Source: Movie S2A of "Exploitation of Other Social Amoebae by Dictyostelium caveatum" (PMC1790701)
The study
The authors use live-cell microscopy, cell mixing and cultures separated by dialysis membranes to ask how D. caveatum interacts with other social amoeba species, both as single cells and during the multicellular development that follows starvation.

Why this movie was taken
It is the control, D. discoideum alone with no D. caveatum added, for comparison with a mixed population filmed in the same conditions. The cells are D. discoideum strain DH1 carrying a GFP plasmid (pTX-GFP), starved in a chamber of 2% Phytagel in buffer. The same field appears twice: left, apparently phase contrast; right, apparently GFP fluorescence in grey, which marks the D. discoideum cells (panels are not labelled; inferred from the methods). 5x objective, images recorded every 45 s, though the movie seems to show only some of them. The printed clock (hours:minutes:seconds) starts with the recording and runs to about 24 h 10 min. No scale bar is visible in the first and last frames.

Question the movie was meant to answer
How do the arrangement, shape and movement of a starving D. discoideum population change over about a day when no other species is present?

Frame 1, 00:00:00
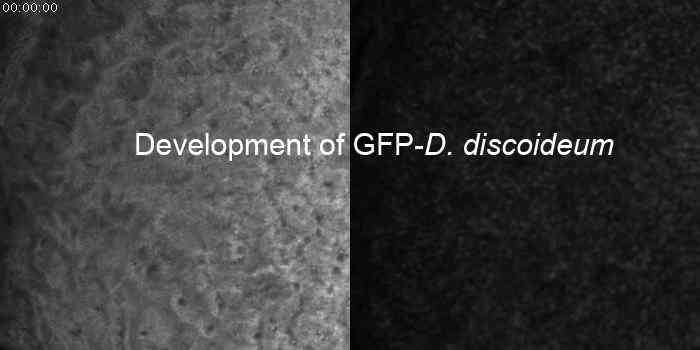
The population here is a lawn of *Dictyostelium discoideum* amoebae that have lost their food and must now switch from solitary feeding to collective development. In this species, starvation is known to induce the genes for cAMP signalling: adenylyl cyclase makes the cAMP, the receptor cAR1 senses it, and secreted phosphodiesterase clears it between pulses. Each cell relays the pulse outward and crawls toward its source by polymerising actin at the front and contracting myosin II at the rear. Adhesion proteins then help hold cells in head-to-tail streams, which gather into mounds, and each mound forms a tip that can lead a slug or build a fruiting body of stalk and spores. With no *D. caveatum* present, this control asks how far and how fast that programme runs by itself in the chamber.

At the start, the cells have not visibly aggregated. The GFP-bearing amoebae give a weak, finely grained signal spread across the field, with no streams or bright mounds, as expected of a thin, dispersed layer. The phase view is patchy, with small dark spots, but these have no clear GFP counterpart and may partly reflect the gel. Individual cells are not resolved, so their polarity and any early cAMP signalling cannot be judged from this single frame.

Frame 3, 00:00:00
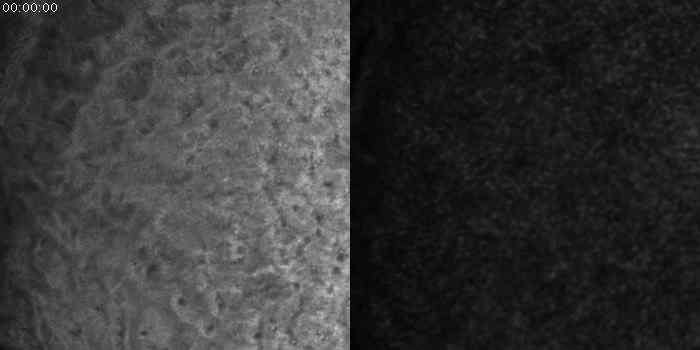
The amoebae have not moved or regrouped, because no biological time has passed: the clock still reads 00:00:00 and this is the same starting view held behind the titles. The lack of change therefore says nothing about whether the cells are motile or already exchanging cAMP. The movie's own labels do confirm that the paired views are phase contrast and GFP, so the second view can be read as the distribution of the *D. discoideum* cells themselves.

With the lettering gone, the faint GFP grain can be followed through the whole layer, with no stream, mound or other dense gathering that the title might have hidden. The starved population therefore enters the recording still dispersed, the baseline against which any later clustering can be judged.

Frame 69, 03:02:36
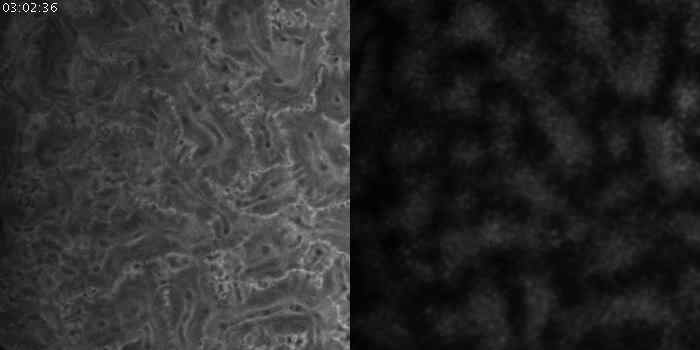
The starved amoebae have begun to aggregate, and the once even lawn is breaking into broad, loose gatherings with thinned ground between them. The GFP stays nearly uniform for the first hour and a half, mottles faintly by about two hours, then separates sharply in the last half hour. Because the gaps darken as the patches brighten, cells have probably moved and packed together rather than simply made more GFP.

In phase, short curved ridges lengthen into winding bands with beaded edges, probably the margins of cell sheets and early streams. The slow start followed by fast sorting fits cells first building up cAMP relay and adhesion, then drawing neighbours in by chemotaxis, although no cAMP waves can be followed here. The patches are still diffuse, with no compact mound or tip.

The wholesale change in phase texture suggests that it reflects mostly the cell layer, more than I first allowed, rather than fixed gel.

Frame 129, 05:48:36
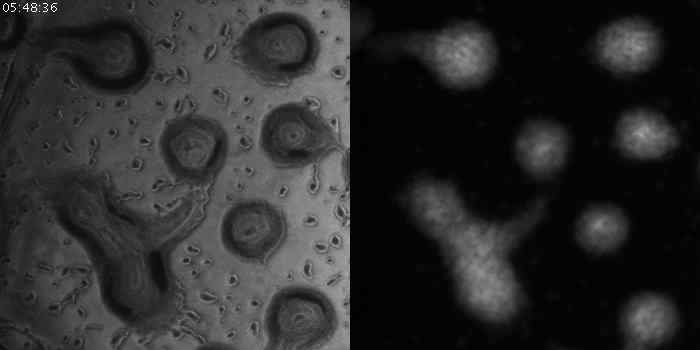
The amoebae have completed most of their aggregation, turning loose sheets into compact mounds that have begun to turn. Separate gatherings stand on clearing ground by 03:30, and many round up by about 04:50. Each narrows while its GFP brightens and its phase edge darkens, so cells are probably piling into thicker, steeper-sided masses as chemotaxis and cell-cell adhesion pull them in.

The GFP texture inside the six rounded mounds creeps steadily round its centre at about 1–2.5° per minute, four turning one way and two the other. Cells are therefore circling as a group, each mound with its own handedness, as known in *D. discoideum* mounds (PMC9623536). Single cells cannot be followed, and the joined masses do not turn.

Mounds also compete and fuse. A small aggregate joins its neighbour by 04:25, and a broad stream links two others. By 05:20 three mounds and this stream form one branched mass; the bridge to the fourth then thins almost away as that mound rounds up separately, probably because cells at each end follow their own signalling centre.

Single amoebae remain between mounds, some elongated; their GFP is too faint to register beside the thick aggregates. No clear tip has formed.

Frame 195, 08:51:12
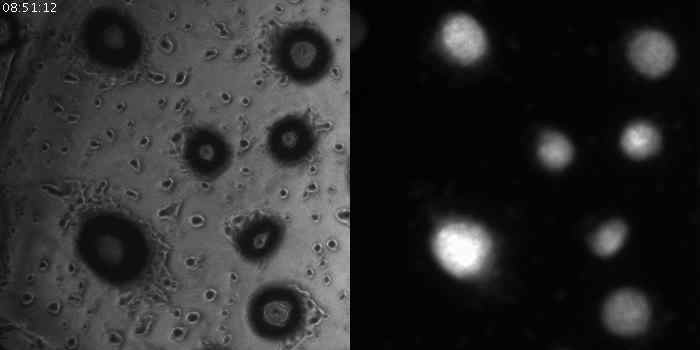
The mounds are tightening into compact domes while their cells keep circling. Most footprints shrink by about a quarter to a third, and the phase edge thickens until only a small bright centre remains, as expected of a steep dome bending light. Cell-cell adhesion, myosin II-driven cortical tension and chemotaxis inward probably pull cells up into the mound.

The circling speeds up in two right-hand mounds. From about 07:40 their GFP texture turns at roughly 4–6° per minute, a full turn in one to one and a half hours, in opposite senses. The small mound at lower right slows almost to a stop by about 08:20 as its outline becomes oblique, perhaps early tip formation, though no definite tip is visible.

The branched mass does not split and shows no steady turning. Its side stream is drawn in by about 06:50, then the bent body shortens at both ends, fastest from 07:20 to 08:20, into one oval mound. Its area nearly halves while its total GFP barely changes, so the brighter centre reflects cells stacking rather than new GFP.

From about 07:50, shrinking mounds leave ragged fringes with little GFP, perhaps stragglers and shed sheath. Single amoebae between mounds are now mostly rounded and remain unrecruited.

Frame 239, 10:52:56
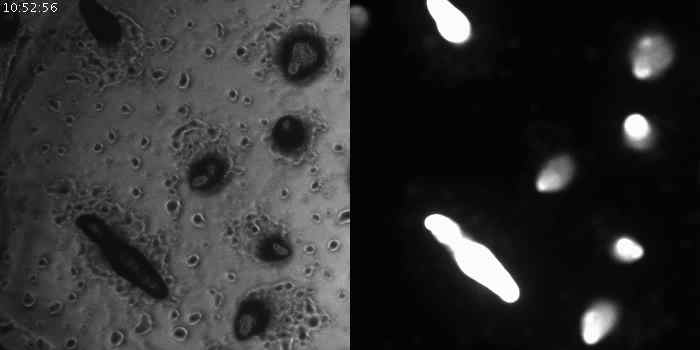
The mounds are now making tips and stretching into finger-like or early slug-like bodies. In *D. discoideum*, prestalk cells are known to sort to the tip, which emits cAMP and leads the cells behind it, probably with crawling cells wedging between one another to lengthen the mass.

The fused mound becomes two-lobed from about 09:10, then extends both ways. By 10:52 it is about two-thirds as wide and roughly twice as long, with a waist near one end. It probably has two competing tips and may split. The upper mound brightens by 09:32, then stretches out of view.

Smaller mounds follow, showing bright points between 09:52 and 10:52. The large upper-right mound is among the last, so size alone does not set the timing. Its internal turning, and that of the mound at the lower right corner, slows to less than half as the tips appear, fitting a switch from circling to pushing outward along an axis. Bright points may be cells stacked in raised tips or stronger GFP expression. Bodies point in different directions, suggesting local control, and several shift off their fringes, leaving cells or sheath behind.

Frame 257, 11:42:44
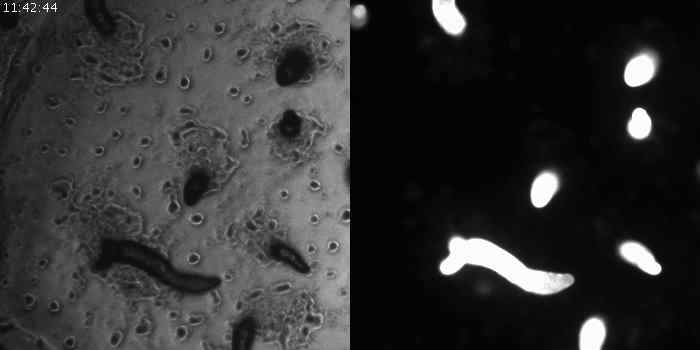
The aggregates are becoming slugs, and the fused mound makes the change in two steps. It first draws in its length by about a third by 11:17, then from 11:26 sends its lower end out as a bent, tapering front. It may have reared up as a finger and tipped back down, though height cannot be measured here.

A dimmer, grainy cap marks that front from 11:34. It could be the prestalk zone, whose cells may carry less GFP in this plasmid, or simply a thinner cone of tissue. The opposite lobe folds into two knobs, one now jutting outward. It may be a rival tip, but the body has not split.

In the smaller mounds, bright points spread until almost the whole body shines, while the dim base vanishes and the footprint narrows. This favours cells being drawn up into raised columns, although new GFP could add to it. Bodies slide further off their fringes, which stay put as left-behind cells and probable sheath.

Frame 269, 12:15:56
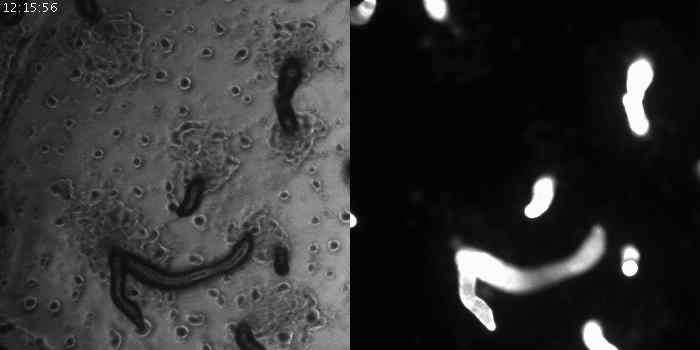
The fused mound now behaves as one body with two competing leaders, supporting the rival-tip idea. Its long front extends and curves upward, while the opposite knob lengthens from about 11:59 into a second tapering arm. The two pull apart from a shared bright bend, probably drawing cells out of that thick reserve, but have not separated.

GFP dims first in patches along the mid-body, then across much of the long arm, as expected if tissue thins as it stretches. The long front also blurs by 12:10, probably because it lifts off the surface. This weakens my reading of the dim cap as prestalk cells with less GFP.

The two upper-right mounds extend toward each other, touch by about 12:05 and form one continuous outline by 12:15. Attraction to each other's cAMP is possible, but overlap without cell mixing cannot be excluded. The small slug at lower right shortens abruptly after 12:05 into two bright spots, perhaps rearing upright and being viewed end-on.

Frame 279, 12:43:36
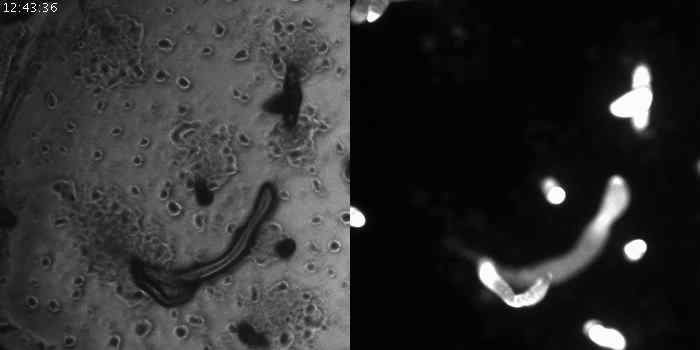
The fused body's two ends now move differently: the long front keeps advancing while the second arm folds back. From 12:24 that arm's tip hooks round toward the long arm, and by 12:43 it overlaps the long arm's flank, perhaps drawn by the dominant tip's cAMP or simply searching; rejoining is not shown. The bright reserve at the bend fades quickly by 12:30, so its cells have probably spread into the arms. The rear slides off its fringe, leaving a faint trail of probable sheath and shed cells. The front now outshines the mid-body, further weakening the dim prestalk cap idea; thickness and tilt explain the GFP better.

The joined upper-right pair sends out a side arm at its junction from 12:21, which grows into a cone as both ends narrow. This favours true fusion under a new shared tip, but seams persist, so one body lying over the other remains possible.

The central slug foreshortens to a round spot by 12:35, as the lower-right one did; both are probably standing upright, and the latter's shifting outline suggests swaying.

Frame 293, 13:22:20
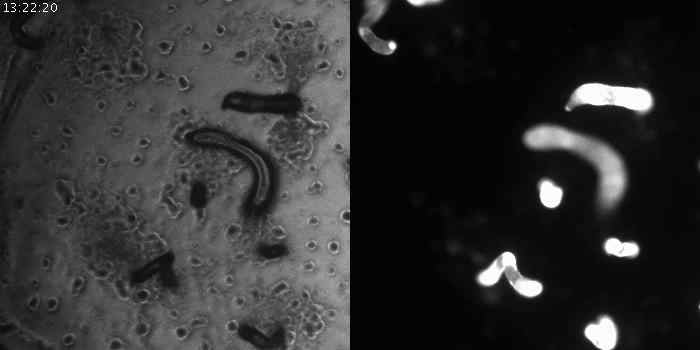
The fused body has split into two separately led slugs. From its hook the second arm straightens across the long slug's flank by 12:49, and a clear gap separates them by 12:57. The long slug pulls its rear free and follows its tip through a broad turn, as expected when cells throughout the body crawl after tip-derived cAMP. The smaller slug keeps the old rear and bends into an inverted V, its free arm still searching.

The upper-right pair does the opposite. Its side arm lengthens while both old ends shrink into it, leaving one straight slug by 13:08 and a fine, bent tip by 13:22. This strongly favours true fusion under a new shared tip over simple overlap.

The central slug's free end sweeps around a nearly fixed base between 12:57 and 13:08, then foreshortens again, supporting a raised, swaying front. No stalk or spore head has appeared.

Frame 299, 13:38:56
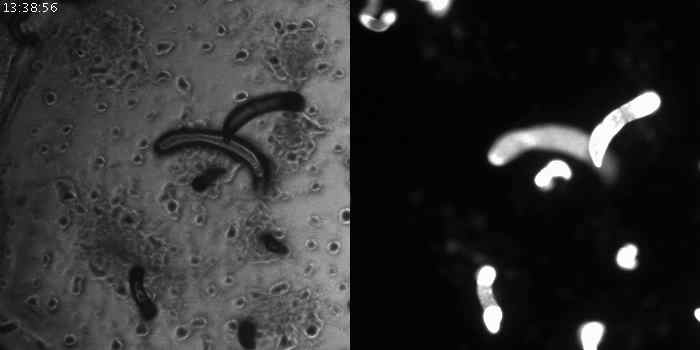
The bodies remain in the slug stage, searching or travelling, and none is yet building a fruiting body. The long slug migrates as a unit: its front keeps advancing and bending while its rear comes forward, as expected of cells crawling together behind an organising tip. A sharper, brighter tip and a fainter, blurred rear probably mean that the front is settling toward the focal plane as the rear leaves it.

The upper-right slug extends its tapered tip in an arc, its rear almost fixed. In GFP, the tip reaches the long slug's flank by about 13:30 and lies across it by 13:38. Both keep distinct outlines and the long slug keeps advancing, so crossing at different heights is likelier than fusion; the phase view seems to lag, so GFP times the encounter better.

The V-shaped slug straightens by 13:27 as its free arm swings around the old rear. The central slug reaches out and hooks over, while the lower-right one extends and then foreshortens, supporting repeated rearing and swaying.

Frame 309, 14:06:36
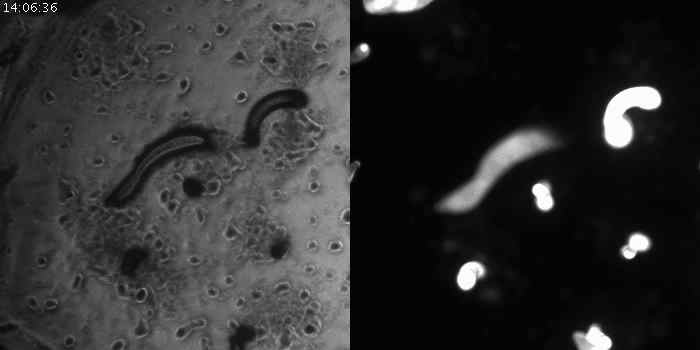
The long slug keeps migrating while its neighbours mostly pivot in place. Its front advances steadily and its rear follows, opening a clear gap from the upper-right slug by about 13:58. The two separate without either losing its outline, which confirms crossing rather than fusion. Faint material remains in the gap, probably slime sheath shed behind the rear. The front stays bright until 14:01, then dims and tapers by 14:06, so it was not settling permanently into focus as I suggested; it has probably lifted again.

The upper-right slug keeps its rear anchored while its pointed tip draws back and rounds up, and the body hooks and brightens. Its tip is probably rearing upward, though contraction may contribute.

The formerly V-shaped slug swings its free arm from one side of its fixed old rear to the other by 13:52, extends by 13:58, then folds compactly. The smaller bodies also repeatedly extend and foreshorten. This could be continued searching or the prelude to culmination, but no stalk or spore head is visible.

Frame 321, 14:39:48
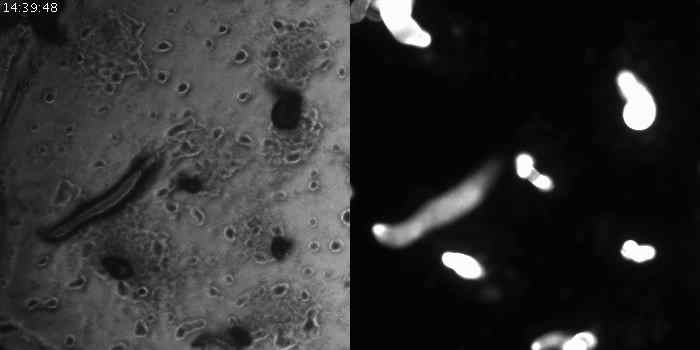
The slugs are still searching and travelling, and the upper-right slug's rounding now looks like rearing. Its hooked body becomes a broad disc in GFP by about 14:12, with phase following by 14:17. After 14:28 a tapered finger emerges from it, growing to 14:39, so cells probably stood up as a column seen end-on and then leaned over. Contraction into a mound followed by renewed tip outgrowth is possible, but no stalk or spore head has formed.

The long slug advances about half a body length while its rear keeps pace, as expected of coordinated crawling behind one tip. From 14:28 that tip shines as a small spot. Slugs at the upper and left margins show similar bright tips, perhaps upturned and seen end-on, though higher GFP in tip cells is possible.

The central and lower-right slugs repeatedly stretch into dumbbells with dim waists, then shorten. The waist is probably a thin span between a standing base and an upturned tip. The formerly V-shaped slug unfolds into a short tapered body.

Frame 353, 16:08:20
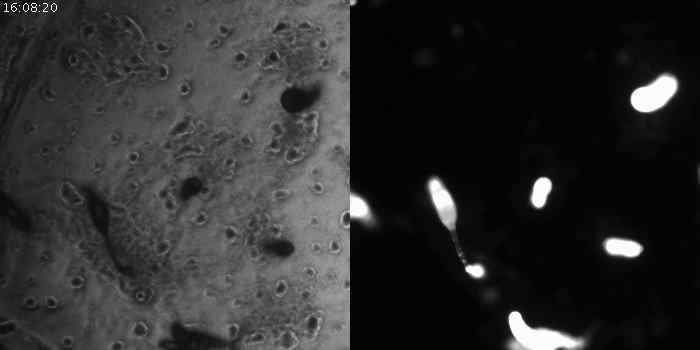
The formerly V-shaped slug has begun to culminate, turning from a searching slug into a young fruiting body. By 15:10 a small GFP-bright foot separates from its old rear, and from 15:37 a thin, dim stalk lengthens between foot and body. By 16:08 the stalk is nearly as long as the spindle-shaped cell mass it carries. In *D. discoideum*, prestalk cells enter a cellulose tube at the tip, vacuolate and die, extending the stalk as prespore cells climb. Its weak, beaded GFP fits dying cells in a thin column.

The body shows a bright tip, dim middle and bright rear from 15:24, resembling prestalk, prespore and rear supporting-cell zones. Prestalk cells therefore probably carry more GFP, opposite to my early dim-cap suggestion, though thickness may contribute.

The long slug travels mostly out of view, while the upper-right, central and lower-right bodies still sway and foreshorten without visible stalks. At the lower margin, two discs at 15:37 become one sprawling mass with a raised finger, through contact or perhaps fusion.

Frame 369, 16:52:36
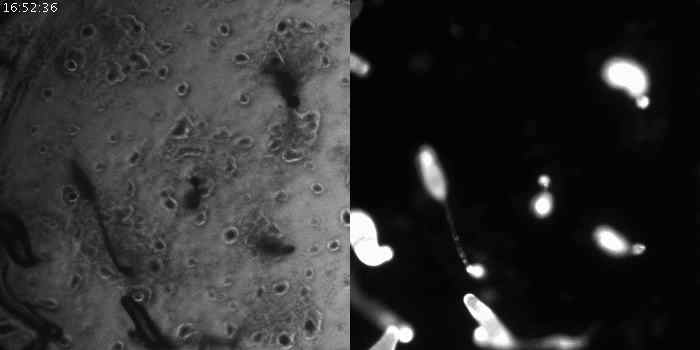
Culmination is spreading from the first fruiting body to the three bodies that had been swaying. A small GFP-bright knob becomes distinct at one end of the lower-right and central bodies from about 16:16 to 16:22, and of the upper-right body by 16:38. Each knob then stays put while the larger mass draws away, so they are probably feet rather than tips, as in the first fruiting body. The gaps stay short and hold little GFP, consistent with new stalks, though foreshortening hides their true length.

The first fruiting body's stalk lengthens steadily by over half while its cell mass keeps a similar length, as expected when prestalk cells feed the stalk at the tip and the rest are carried up. Its tip stays brightest, but the bright rear zone is no longer clear, weakening my three-zone reading; tilt or focus may contribute.

Slugs at the left and lower margins still extend and bend, so culmination is set locally rather than by one shared clock.

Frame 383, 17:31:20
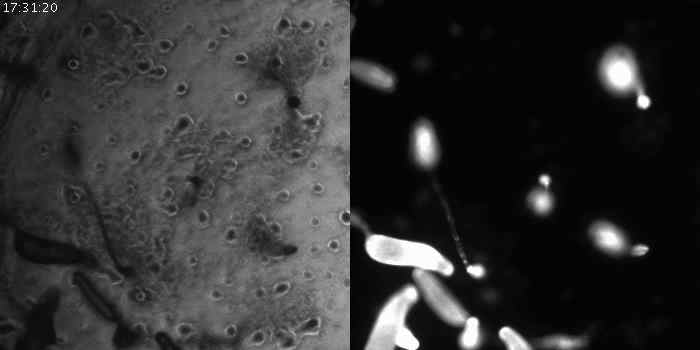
Culmination continues in the four bodies standing on feet, while neighbouring slugs are still migrating. The first fruiting body's stalk lengthens by roughly half again as its cell mass shortens from a spindle toward an oval. The mass blurs in phase, probably because it is rising. At upper right, the mass draws away from its fixed knob and a thin, GFP-poor column appears between them by 17:17, supporting a foot and new stalk. The central and lower-right masses separate more slowly; the central one dims and blurs, perhaps also rising.

The left-margin slug straightens and advances tip first, leaving a faint tail of probable sheath and shed cells. By 17:25 its flank meets another slug's tip, but both keep their outlines, so fusion is not shown. That second slug has pulled out of the sprawling lower mass, leaving a separate short body behind, so the mass was probably overlapping slugs rather than a lasting fusion. Dim collars behind bright slug tips leave GFP an uncertain prestalk guide.

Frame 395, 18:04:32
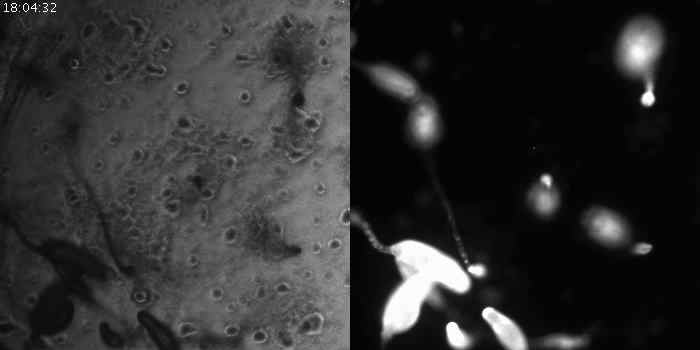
The slugs at the left margin are crowding together while culmination continues on the established feet. The lower slug advances tip first and meets the left-margin body's flank by about 17:53, so their GFP outlines form one broad junction. The dim slug shortens on one side of that junction while dim tissue shows on the other side from about 17:53. It is therefore probably passing beneath its brighter neighbours; fusion is not shown, as bright, overlapping bodies could hide seams. The lower slug's side lobe folds into its flank by 17:59.

The left-margin body also draws out a longer, regularly beaded thread much like the first fruiting body's stalk. My reading of that tail as sheath and shed cells now looks doubtful; it may be a stalk laid down nearly flat, with the cell mass carried along its end.

The first fruiting body's stalk lengthens only modestly while its cell mass rounds and blurs. The upper-right, central and lower-right masses also dim and spread beyond fixed feet, probably rising out of focus as prestalk cells extend their stalks. The blurred, spindle-shaped upper-left body, with a faint thread at its rear, reaches the first mass in projection, probably raised on a stalk of its own and possibly at another height.

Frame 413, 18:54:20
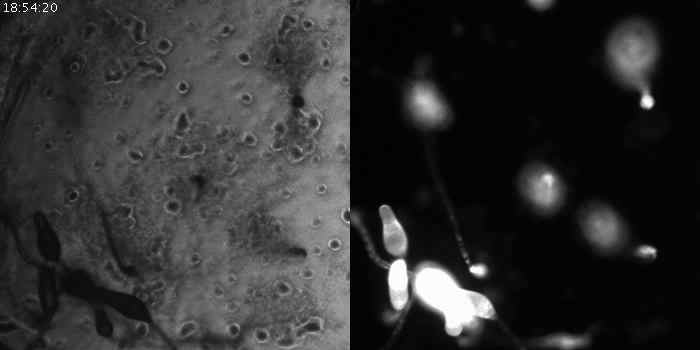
The bright junction at the left margin comes apart into separately led bodies, so its slugs had mostly overlapped rather than merged. A dim finger and a second body emerge by 18:21, lengthen, and lie clear of the large mass by 18:54. The finger, perhaps the dim slug coming out on the far side, then has a narrow tip above a widened base, like a body starting to culminate. The large mass meanwhile rounds up and gains new contacts, with the neighbouring slug touching by 18:37 and the short lower body by 18:54, though fusion is unproven. Thin threads trail from this cluster, more likely stalks than sheath where beaded.

The upper-left body and the first fruiting body's cell mass form one curved outline by 18:21, which shortens to a single blurred oval by 18:46. Both are out of focus and probably raised, so overlap along the line of sight explains this as well as joining does.

The other three masses broaden and dim around nearly fixed feet, supporting continued rising. The central one now overlaps its foot, as a leaning stalk seen nearly end-on would.

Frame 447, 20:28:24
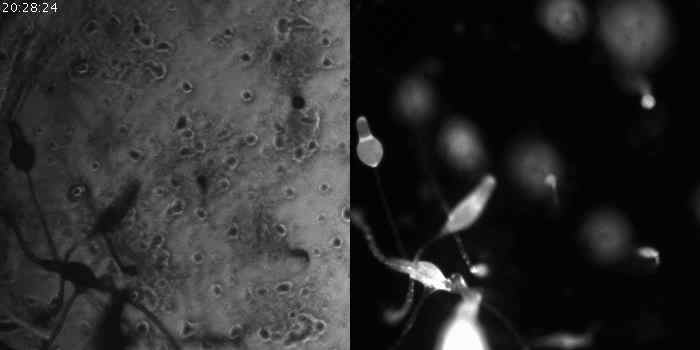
The left-margin cluster is resolving into separate fruiting bodies, as two slugs leave it on their own stalks. The first, already a finger widened at its base, rounds by 19:10 into a cell mass with a narrow tip, then rises steadily on a thin, straight, GFP-poor stalk. The second bends upward, is largely clear by 19:41, and draws out a tapering stalk from 19:57. In *D. discoideum*, tip cells keep entering the stalk while prespore cells climb. The first mass's bright neck and underside may be the upper and lower cups, which help lift and support spores.

The large mass shifts out past the lower margin from 19:10, uncovering a bright spindle where several stalks meet. The spindle then stays put, so it is probably a shared foot or cells left behind.

The upper oval separates into two masses by 19:41, so the two raised bodies had most likely overlapped rather than fused. The other three masses dim or broaden further, and the central one moves off its foot again, as expected of rising or leaning heads.

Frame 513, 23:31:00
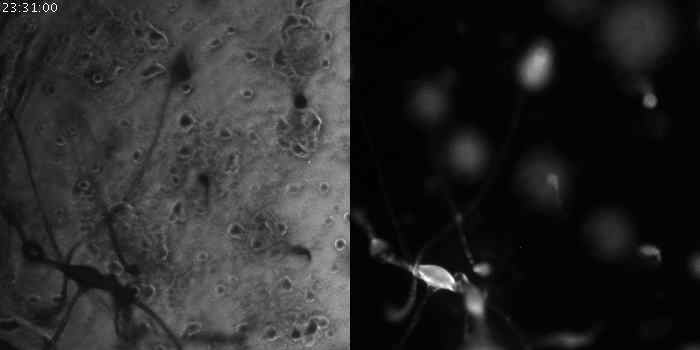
The fruiting bodies are finishing culmination. The second head from the left-margin cluster changes by 20:58 from a spindle into an oval mass with a narrow tip, then rises on a lengthening, GFP-poor stalk. Its apparent climb slows to about half by 23:31, while the tip shrinks into the oval from about 21:59. This fits a dwindling prestalk supply: tip cells enter the stalk and die, leaving the prespore mass on top, although tilt and blur could shorten the tip and hide movement.

The large mass clears the lower margin by about 21:40, and the first head has left the field by about 22:40. The spindle and small feet remain, supporting anchorage or cells left behind. On the left thread, a swelling separates from the spindle between about 20:35 and 21:10 and moves outward along the thread by roughly its own length until about 22:25, while the stretch behind it thins. It then stops, shrinks and rounds into a compact knot. A small group of leftover cells is probably crawling along the old stalk before settling; it might also be trying to build a tiny fruiting body.

The other heads drift little and slowly dim, so most are probably near full height. Spore maturation cannot be judged at this resolution.

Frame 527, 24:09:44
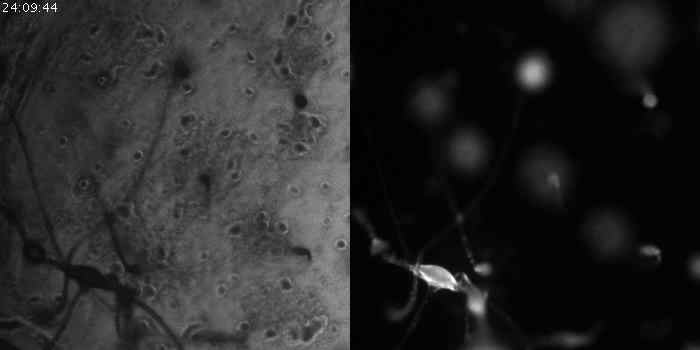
The last visibly climbing fruiting body comes to rest, while the others appear to have finished rising. Its oval cell mass goes on rising until about 23:39, then rounds within roughly ten minutes as its upper end draws down. Its centre slips back toward the foot by nearly half its width before holding still from about 23:59. Most of the tip cells have probably entered the stalk, letting adhesion and surface tension round the prespore mass into a spore droplet. However, rapid rounding with a step back is also what tilting upright and being seen end-on would give, as with earlier bodies, and its soft phase outline allows this.

The other heads, feet and bright spindle hold their places, supporting anchored, near-complete fruiting bodies. Near the upper-right foot, the GFP-poor fringes keep changing outline from one view to the next, so some stragglers are probably still moving.

*D. discoideum* alone thus goes from a dispersed lawn to standing fruiting bodies within about a day, leaving some cells unrecruited; spore maturity remains untested.

